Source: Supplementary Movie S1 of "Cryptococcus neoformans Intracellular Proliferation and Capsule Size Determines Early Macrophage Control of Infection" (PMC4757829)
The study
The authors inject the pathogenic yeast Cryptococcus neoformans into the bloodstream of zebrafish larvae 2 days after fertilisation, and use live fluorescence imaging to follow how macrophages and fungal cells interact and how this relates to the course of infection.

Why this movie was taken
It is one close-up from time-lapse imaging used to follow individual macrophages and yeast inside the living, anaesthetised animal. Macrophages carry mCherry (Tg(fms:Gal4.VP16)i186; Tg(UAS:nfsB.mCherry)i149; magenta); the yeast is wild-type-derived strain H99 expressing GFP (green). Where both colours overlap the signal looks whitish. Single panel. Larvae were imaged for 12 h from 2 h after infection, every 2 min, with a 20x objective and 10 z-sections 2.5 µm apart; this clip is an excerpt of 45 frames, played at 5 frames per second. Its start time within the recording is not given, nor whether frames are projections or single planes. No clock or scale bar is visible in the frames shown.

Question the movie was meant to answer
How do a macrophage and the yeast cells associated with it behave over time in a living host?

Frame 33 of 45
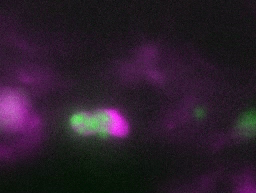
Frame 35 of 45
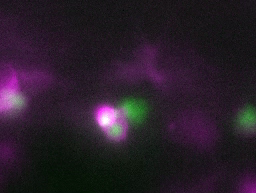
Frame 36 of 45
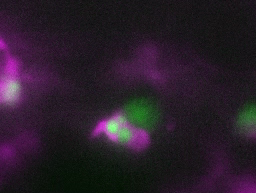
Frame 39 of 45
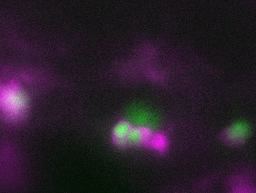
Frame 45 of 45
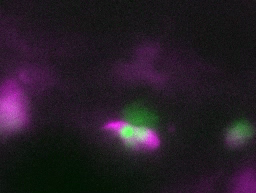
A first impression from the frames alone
The 'defocused' yeast group stays tangent to a sharp macrophage for about 20 minutes without visibly overlapping its lobe. Seen: within about two minutes (34 to 35) three distinct yeast give way to one smooth, rounded GFP body. It widens and dims by 36, then keeps nearly the same size, blur and place to 45. The macrophage beside it stays sharp, and its lobe slides along the haze edge looking almost pure mCherry. Inference: my notes explained the haze as three yeast out of focus. Strongly defocused light from another depth should add GFP over the lobe where the two cross, and an object free to leave the focal plane has no reason to stop at one depth and keep touching the cell laterally. Three readings remain: the clump is stuck to tissue above or below and the cell is attached to it; the lobe is physically kept out by a bounded space holding the yeast; or GFP has leaked from damaged yeast into a confined space. Steady summed GFP fits all three.

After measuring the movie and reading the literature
The green haze is probably yeast out of focus
In the one event filmed, the green cloud beside the macrophage is most likely the three expelled yeast seen out of focus: its light continues beneath the macrophage, and the paper's figure legend already says the yeast leave the imaged volume at this point.

The deciding test cannot be run: the z-stack is not available, so the yeast cannot be found sharp in another plane. What follows concerns one expulsion event in one movie.

A macrophage in a living zebrafish larva has expelled three yeast. Up to frame 34 they are separate green spots; in frame 35 they merge into a smooth green body, which broadens, dims and stays almost still until the movie ends. That part of the first reader's description is right. The reader then argued that defocused light should show over the macrophage lobe, and that it does not.

In the green channel alone it does. The ratio of green just inside to just outside the lobe's edge equals or exceeds the ratio in free tissue at the same radii in 9 of 10 frames; frame 36 is slightly lower (0.43 against 0.47). Digitally removing the haze from the lobe lowers the ratio in 8 of 8 computable frames, so the test could have seen exclusion. The evidence is not perfect. Single ray bundles show less green in the lobe than in free tissue in parts of frames 36 and 37, halo from yeast inside the cell adds light in later frames, and halo-corrected light is only 45-82% of prediction, with a loose null. The lobe looks pure magenta because strong red drowns moderate green. Nor is the cell merely tangent: it covers 31-44% of the disc from frame 39.

This rejects exclusion. It does not separate defocus from GFP leaked at another depth; a soft cloud fits the shape as well as the blurred trio, and total green falls about 18% from frame 34 to 45. Defocus is favoured because one intact yeast becomes a similar disc in frame 20 and recovers in frame 21 with its light about unchanged, because background objects are also blurred late in the movie, and because lysis of three yeast between two frames is a heavier assumption. I put defocus at 90%.

Why the clump keeps its depth is untested. Its edge shifts about 5 pixels while the macrophage centroid swings about 20, which fits yeast resting on tissue and argues against rigid attachment; loose contact remains possible.

The paper had already said this. Figure 4a ends at 48 min, movie frame 34, and its legend states that the vomocytosed cryptococci leave the imaged volume after that. In vitro confocal work likewise shows a yeast exiting along the optical axis. Only the description of the residual blur is left as new.

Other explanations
GFP leaked from damaged yeast into a soft-edged space (about 6%). For: abrupt change; shape fits as well as blurred trio; total GFP falls about 18%. Against: three yeast would have to fail between two frames; an intact yeast makes a similar disc; the authors report exit from the volume. Not excluded without a stack or viability dye.

Bounded space that keeps the lobe out (about 2%). For: merged colours look exclusive; local GFP deficits in frames 36 and 37; halo-corrected ratio under 1. Against: 9 of 10 edge ratios match or exceed free tissue and 8 of 8 exceed simulated exclusion; 31-44% of the disc is covered by the cell in 39-45.

Yeast inside another mCherry cell at another depth (about 2%). For: mCherry at the trio in 32 and 34 (91, 90 vs 57, 44). Against: free-haze mCherry exceeds the same-distance reference by more than 1 grey level in only 1 of 10 frames (frame 38, 42.1 vs 37.5).

Tether or contact between trio and macrophage is compatible with defocus. Rigid attachment is unlikely: haze edge shifts about 5 px, cell centroid about 20 px. Loose contact is untested.

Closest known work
Nearest is the source, PMC4757829 (passages opened): same event, same frame boundary, same explanation; it does not describe the residual blur. Left as new: only that description. PMC2920849 (passages opened): in vitro confocal expulsion in which a yeast moves up to the apical surface, exits and then moves away; same process and axial exit, but no haze and cultured cells. PMC7046190 (passages opened): in vitro widefield scoring of vomocytosis; no defocus point. PMC10826345, PMC9302974, PMC6746390 (openings only, not opened): zebrafish Cryptococcus, macrophage-to-macrophage transfer, conidial shuttling; not the same observation.

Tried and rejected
Half-disc shape fits: reject only a sharp sphere; size and amplitude poorly determined. First lobe test crashed and used a bad mask. Lobe regression: slope 0.71, but nulls ranged -0.39 to 0.69, one of them contaminated by an undetected yeast. Ray bundles: frames 36 and 37 partly against, frame 38 uninformative; replaced by edge ratios with a simulated-exclusion control. Consecutive repeated frames: none. Side lead, not pursued: dim mCherry still overlaps the 'expelled' trio in frames 32 and 34; enclosure and overlap cannot be separated in widefield.

